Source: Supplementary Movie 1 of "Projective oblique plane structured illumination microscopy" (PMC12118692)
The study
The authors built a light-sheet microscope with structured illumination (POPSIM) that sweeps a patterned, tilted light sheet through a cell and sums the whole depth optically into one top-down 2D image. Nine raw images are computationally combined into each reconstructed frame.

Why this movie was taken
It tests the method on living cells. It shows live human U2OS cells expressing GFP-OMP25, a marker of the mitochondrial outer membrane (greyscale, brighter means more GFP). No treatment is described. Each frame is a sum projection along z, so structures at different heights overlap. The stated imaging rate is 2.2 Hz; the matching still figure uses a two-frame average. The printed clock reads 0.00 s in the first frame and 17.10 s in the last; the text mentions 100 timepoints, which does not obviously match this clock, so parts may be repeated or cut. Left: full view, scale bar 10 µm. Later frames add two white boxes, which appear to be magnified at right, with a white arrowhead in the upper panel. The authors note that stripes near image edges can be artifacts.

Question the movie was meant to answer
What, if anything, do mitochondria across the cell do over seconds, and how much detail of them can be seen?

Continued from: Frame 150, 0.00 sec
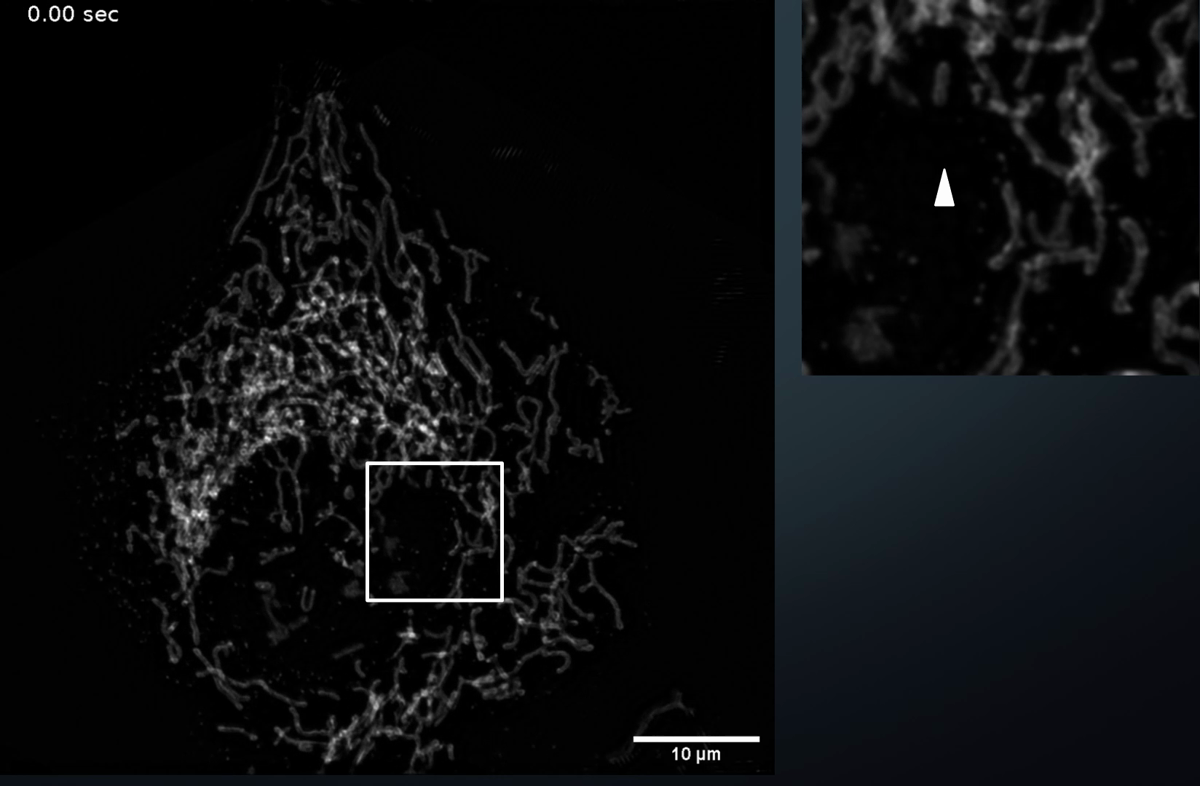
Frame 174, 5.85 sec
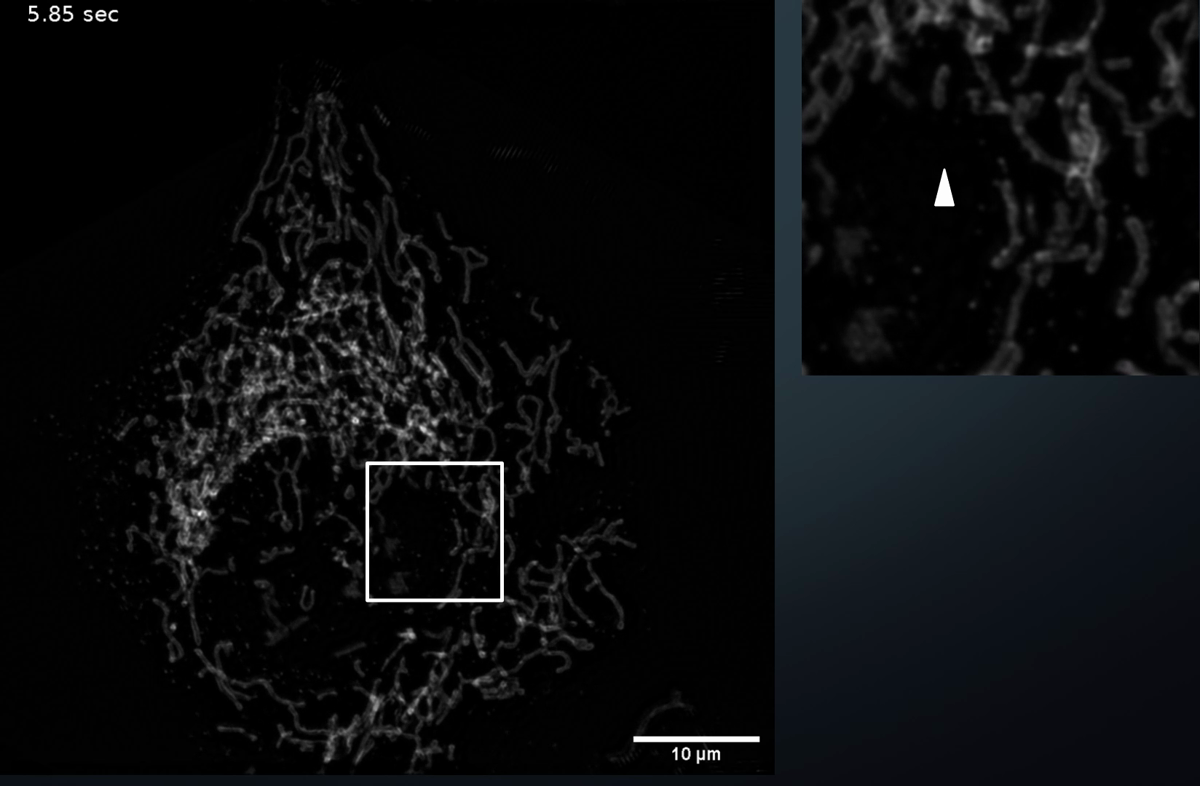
A rim mitochondrion appears to come apart early in the replay, before any branch reaches toward the arrowhead. The U-shaped mitochondrion first swings its arms relative to the crossbar. The link to one arm then fades to background within about a second, at about 3.6 s of the recording, and the arm remains as a separate short rod. So abrupt and lasting a break fits Drp1-driven division, but no division protein is labelled; two overlapping mitochondria parting, or a link tilting out of the projection, could look the same. The rest of the U stays over the crossbar, an early step in the gathering proposed in the last note.

The curved tubule from whose end the branch later grows shows no visible extension. Branch growth is therefore a discrete later episode, perhaps when a motor or microtubule tip engages, and not a continuous creep from the start.

The neighbouring C-shaped tubule gradually straightens, as if released from a bend or pulled from one end. The paired tubules over the nucleus begin drawing up, and a strand across the perinuclear crowd straightens and stands out. The signal dips by about a tenth across the cell, but it had recovered by about 12 s in the first pass, so this is not lasting photobleaching.

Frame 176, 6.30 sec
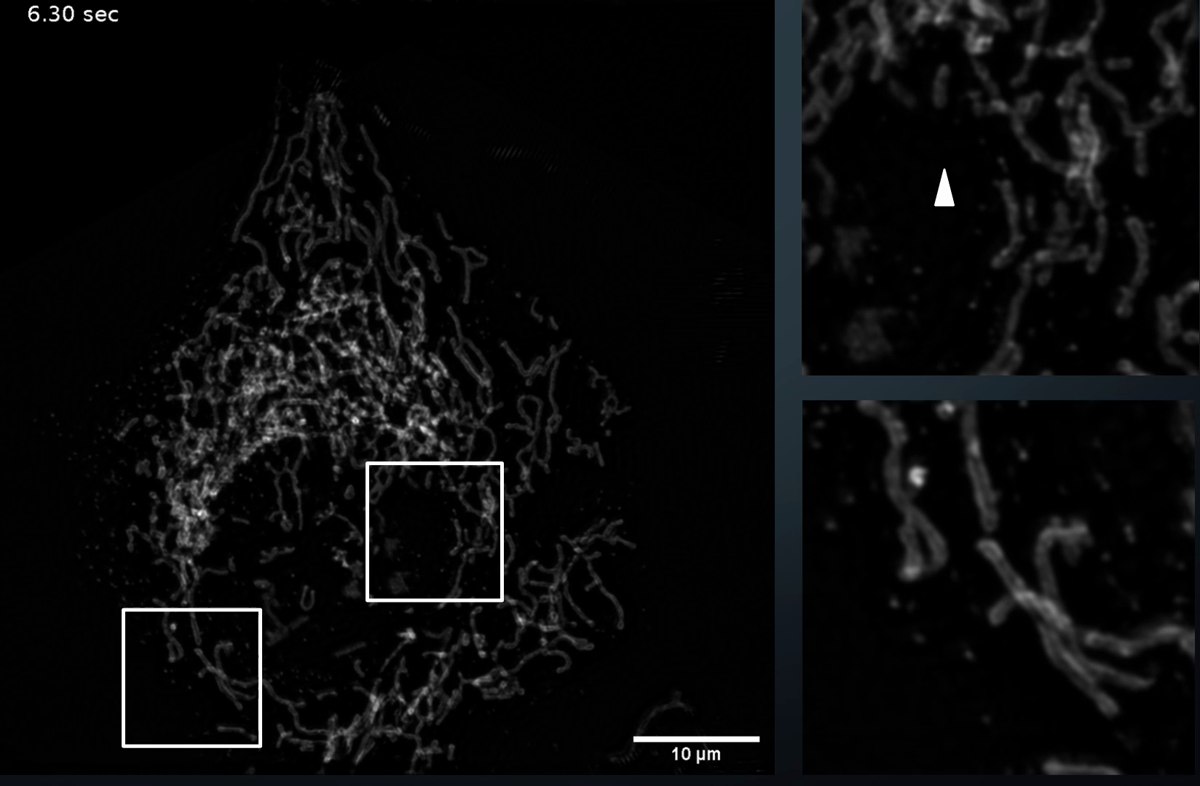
The mitochondria do not visibly rearrange over this 0.45 s, but a second magnified region, at the nuclear edge opposite the branch-forming rim, shows how they are arranged there. A tubule running down the edge ends about half a micrometre or less from the rounded tip of the next. What I earlier counted as one long edge tubule may therefore be separate segments, at least at this moment. They could be products of an earlier division or prospective fusion partners, but neither event is seen.

Beyond the gap, several tubules converge, brighten where they overlap and splay apart again. They probably share a microtubule bundle, though some may be truly branched. Paired edges and rounded ends again fit GFP-OMP25 on the outer membrane around an unlabelled interior. A neighbouring tubule doubles into a narrow loop beside a compact bright body, perhaps a small mitochondrion or a GFP-OMP25 aggregate. This sparse edge offers a clear place to watch for contact or separation.

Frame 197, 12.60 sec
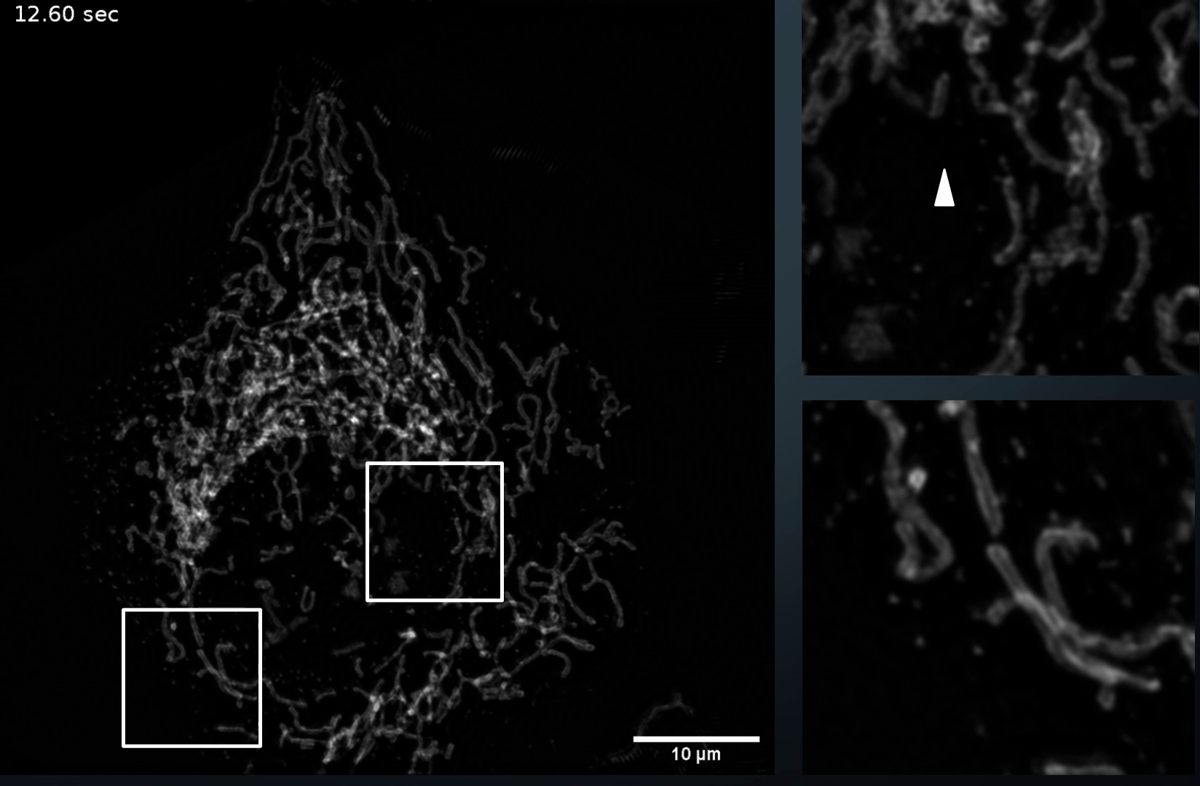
Two mitochondria at the lower nuclear edge draw together along their sides, so contacts here can form within seconds without long-distance travel. The splayed tubules beyond the convergence hold apart until about 10 s of the recording; the magnified views now run about 1.35 s ahead of the printed clock. The shaft of one then bows against the other within roughly a second and stays there, while its rounded tip remains nearly in place as a short knob on a narrow neck. Such a sideways snap fits a released tether, elastic recoil or motor pull along a shared microtubule bundle. Side-to-side contact could precede mitofusin-driven fusion, but adhesion or overlap in depth would look the same, and the knob is not proof of budding or fission.

The end-to-end gap upstream persists, so those edge segments probably are separate, although close apposition has not led to visible joining. The doubled tubule opens into a rounder loop beside its unmoved bright body. On the opposite rim, the U-shaped mitochondrion gathers further onto its crossbar, still before any branch extends toward the arrowhead.

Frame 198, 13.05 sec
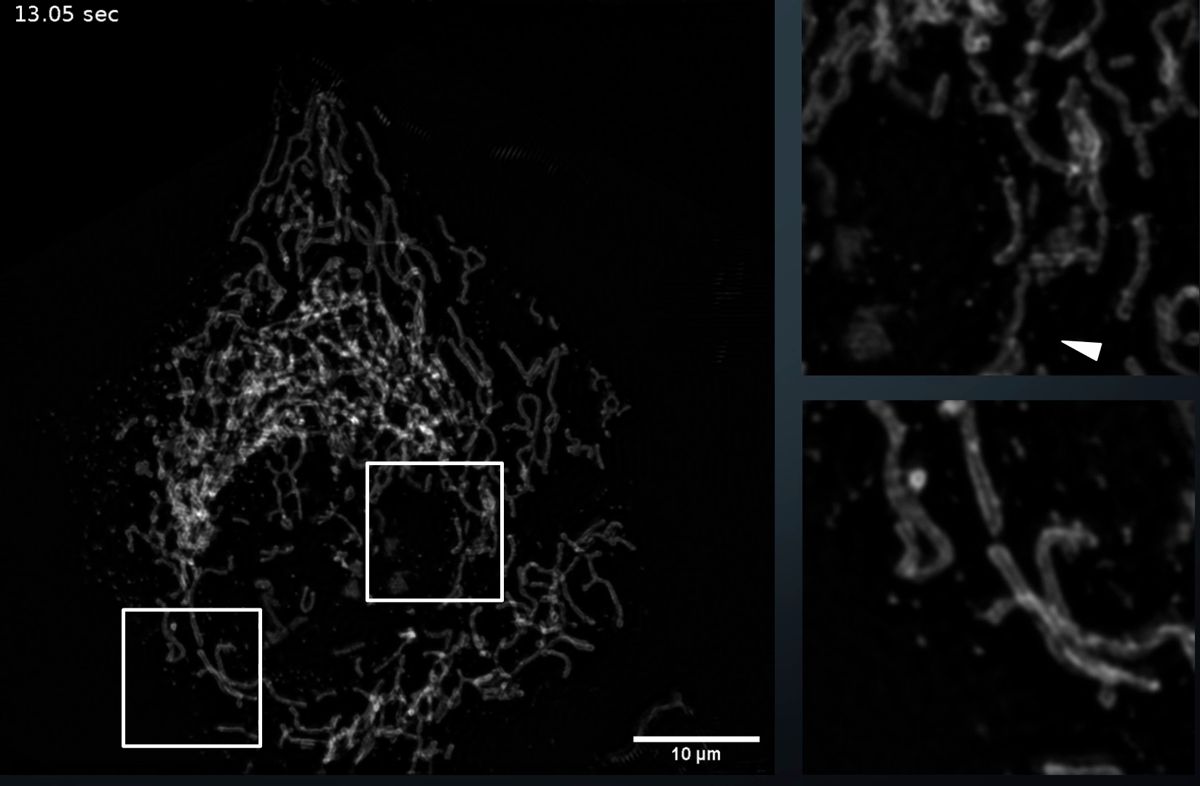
The mitochondria do not visibly rearrange over this 0.45 s, so the side-to-side contact at the lower nuclear edge holds, as does the short knob on its narrow neck. The end-to-end gap upstream and the rounder loop beside its bright body also persist. Brief stillness between episodes fits tubules resting at a mechanical balance, with tethers and membrane tension resisting motor pull, though none of these is measured.

On the opposite rim, the authors' arrowhead now points to cytoplasm just below the gathered U-shaped mitochondrion and its crossbar, beside the lower rim tubule. No mitochondrion fills that space yet. This is probably where the second thin tubule seen in the first pass will extend, so the gathered cluster exists before its outgrowth. Slight differences in the cluster's texture are no larger than frame-to-frame flicker and do not show that growth, fusion or fission has begun.

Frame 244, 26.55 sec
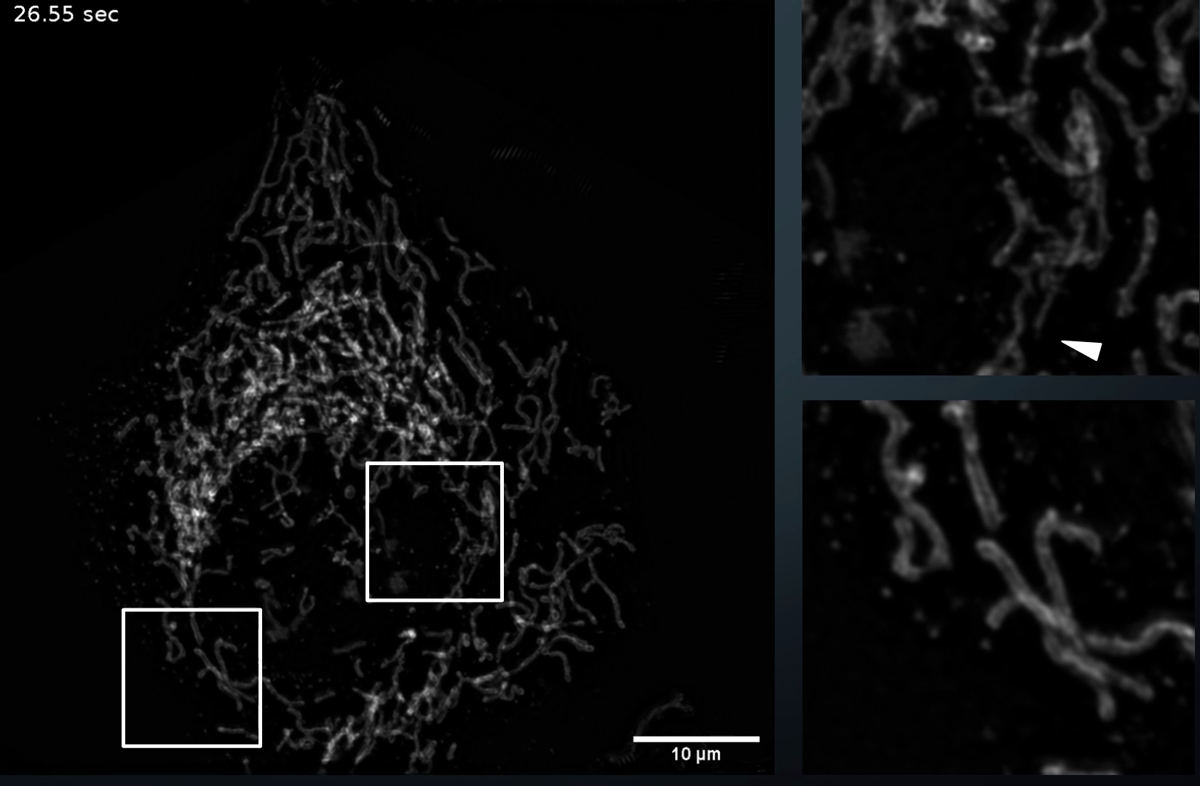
The mitochondria are reversing one contact while making new ones, so touching alone commits them to little. At the lower nuclear edge, the bowed shaft mostly peels away again between about 18 and 22 s of the recording. The short knob becomes a longer, blunt arm and the two far ends form a fork, while the tubules still cross upstream. This supports reading the knob as an exposed tubule tip and the earlier contact as reversible tethering or overlap, not fusion or budding. The splaying suggests a released tether or a renewed pull. Upstream, the end-to-end tips slide slightly out of line without joining, while the looped tubule comes to touch its nearly stationary bright body.

On the opposite rim, the gathered cluster sends a thin, straight tubule toward the arrowhead. It emerges at about 14-15 s, advances at about 0.2 µm/s to roughly 2.6 µm by 25-26 s, and is beginning to shorten at the end of this interval. This replays the outgrowth of the first pass from its start and adds no independent event. So even an advance fits either a motor moving against membrane tension or attachment to a growing microtubule tip.

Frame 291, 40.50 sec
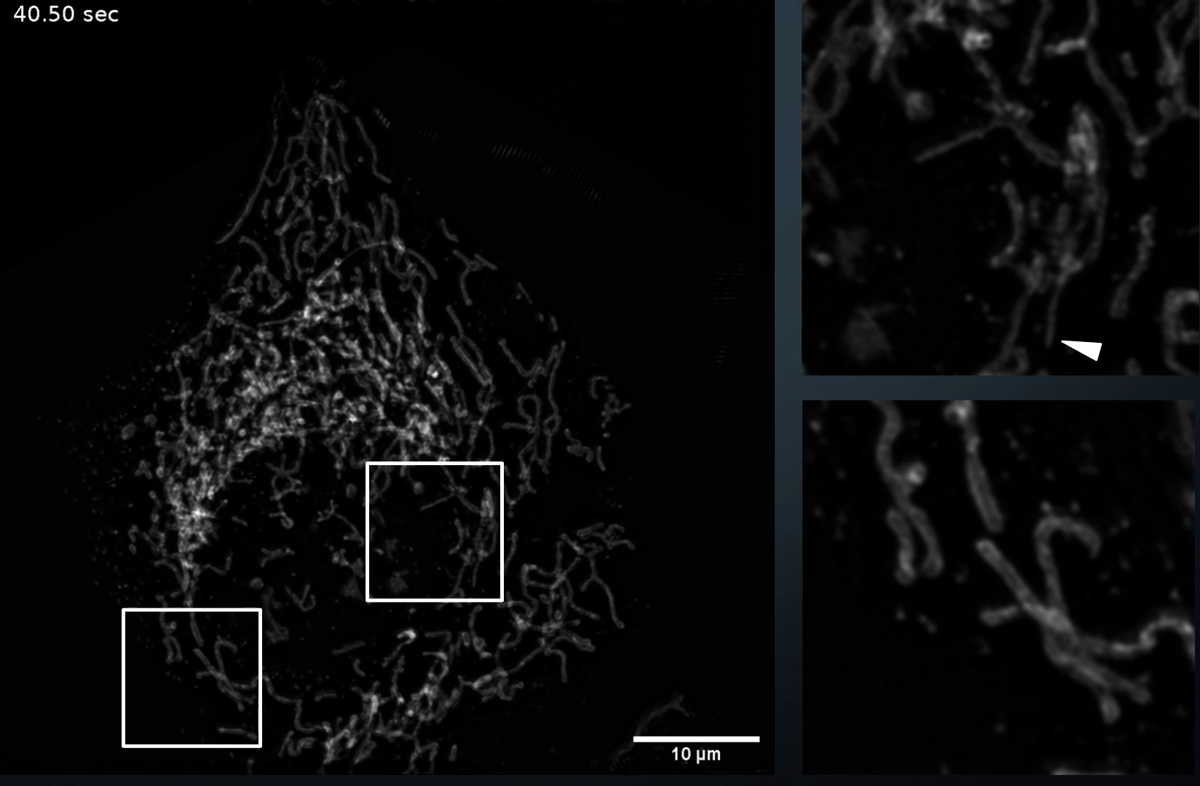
The mitochondrial protrusion at the arrowhead draws back and grows again, behaving as a reversible tether-like tube. It loses roughly 1 µm by about 31 s of the recording, regains most of that by about 36 s, then creeps to the arrowhead and nearly stalls. A detached motor followed by a fresh pull, or a microtubule that shrinks and regrows, would fit, although tilt could hide part of so faint a tube. The renewed growth also takes a slightly different line. The branch over the nucleus grows over roughly the same period in another direction, which fits separate microtubule tracks better than whole-cell drift.

At the lower nuclear edge, the loop beside the bright body thins at its far end and is open by about 40 s, leaving two parallel arms. Fission could do this, but separation of touching tips is likelier, given the earlier doubled shape. A short arm projecting across the crossing swings outward and lengthens slightly at about 29-31 s, then holds, while the forked far ends stay nearly in place. The neighbouring angular tubule relaxes into a smooth hook by about 31 s. The end-to-end gap persists without fusion.

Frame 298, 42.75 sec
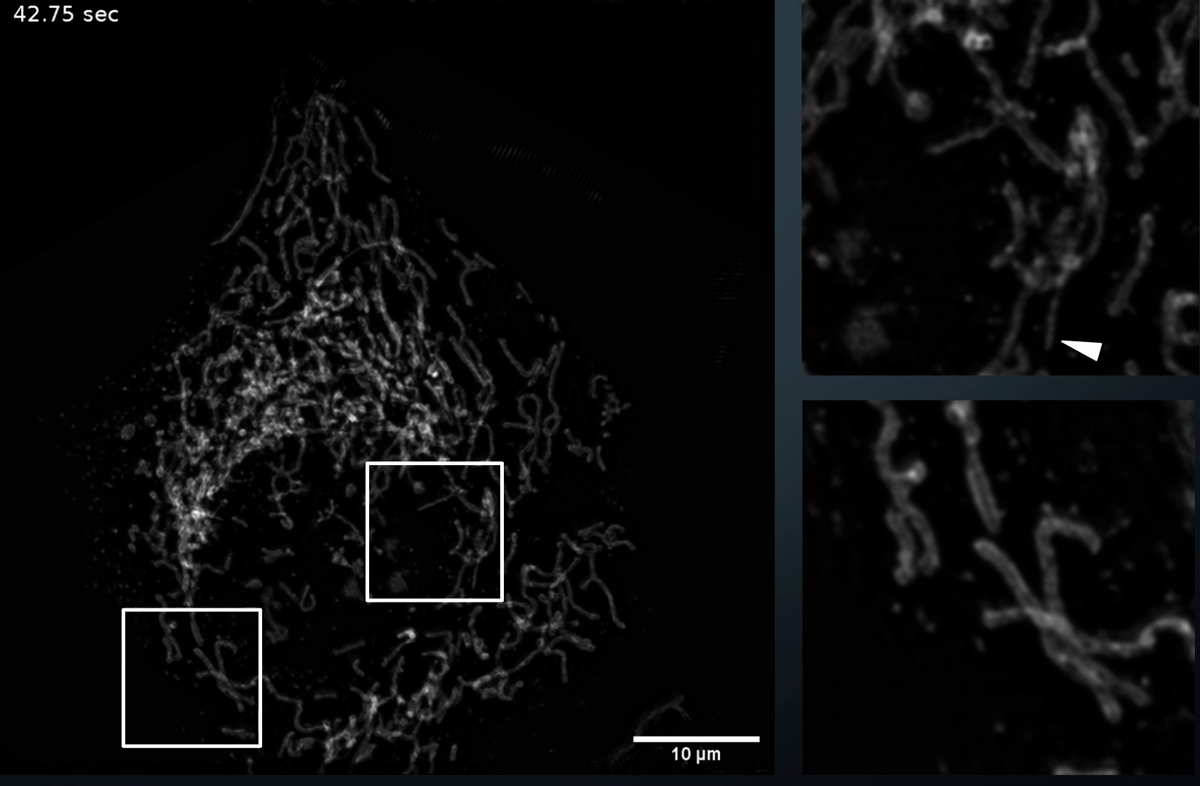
The mitochondrial branch over the nucleus now gives up some length, losing roughly 0.5 µm from its tip in about 1.5 s while its base stays anchored. This is the recoil noted in the first pass, replayed, so it adds no independent example. The thin tubule at the arrowhead holds its reach meanwhile, so the retraction is local to one branch. A motor slipping or partly detaching, with membrane tension pulling the tube back, would fit, as would shortening of a microtubule to which the tip was attached; a small tilt out of the projection could shorten it similarly.

At the lower nuclear edge, the hooked tubule keeps its smooth bend, so its relaxation lasts through this interval. The two arms beside the bright body remain separate. The end-to-end gap and forked arms persist, so no fusion or fission is evident.

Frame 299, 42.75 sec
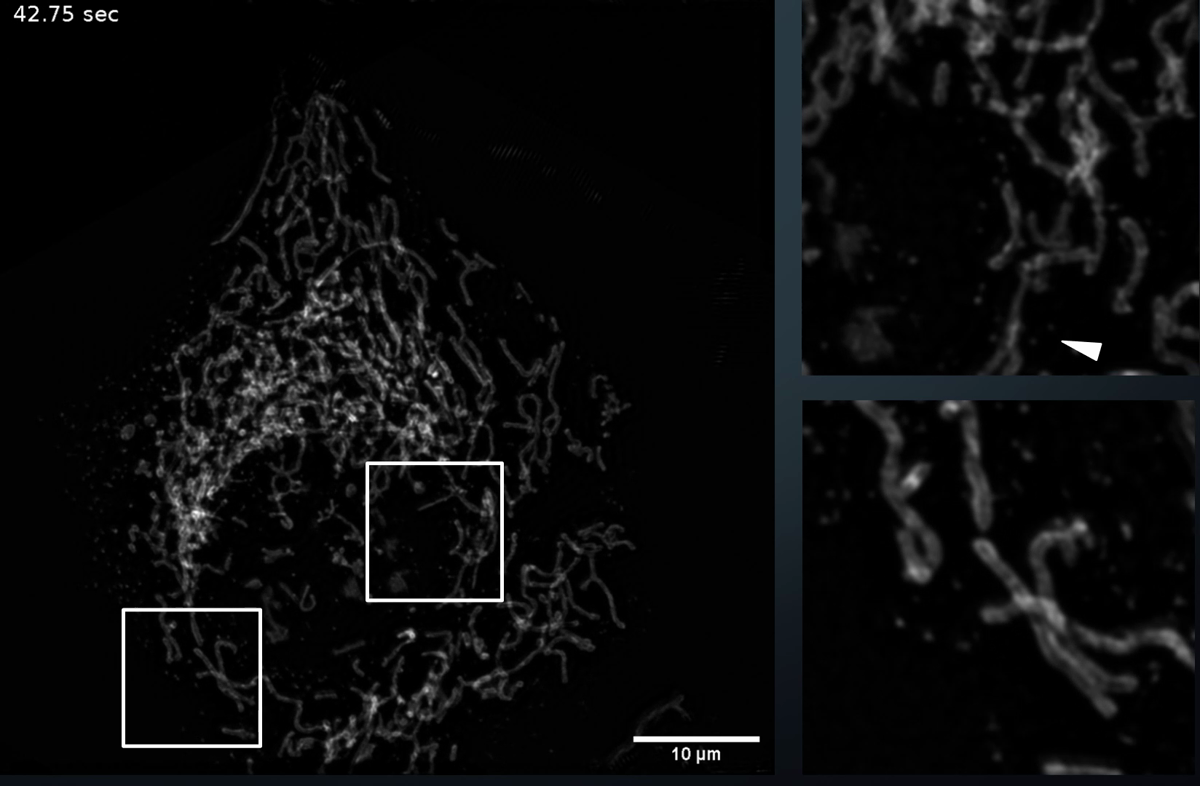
The mitochondria have not undone their outgrowths: the clock and the whole-cell view stay at 42.75 s, with the branch over the nucleus still visible there, while the magnified regions have jumped back to the start of the recording. The missing branch and the empty space at the arrowhead are therefore not retractions, and the closed loop is not re-fusion.

The comparison does show the mitochondria before and after. On the upper rim, a U-shaped mitochondrion sits over a straight crossbar beside a C-shaped tubule, before gathering and outgrowth. At the lower edge, the doubled tubule is a closed loop, the end-to-end tips are aligned, and the far shafts lie close together with one tip bent out. Those shafts were thus already close before splaying, making the contact near 10 s a return, consistent with reversible tethering. No fission or fusion can be read across this jump.

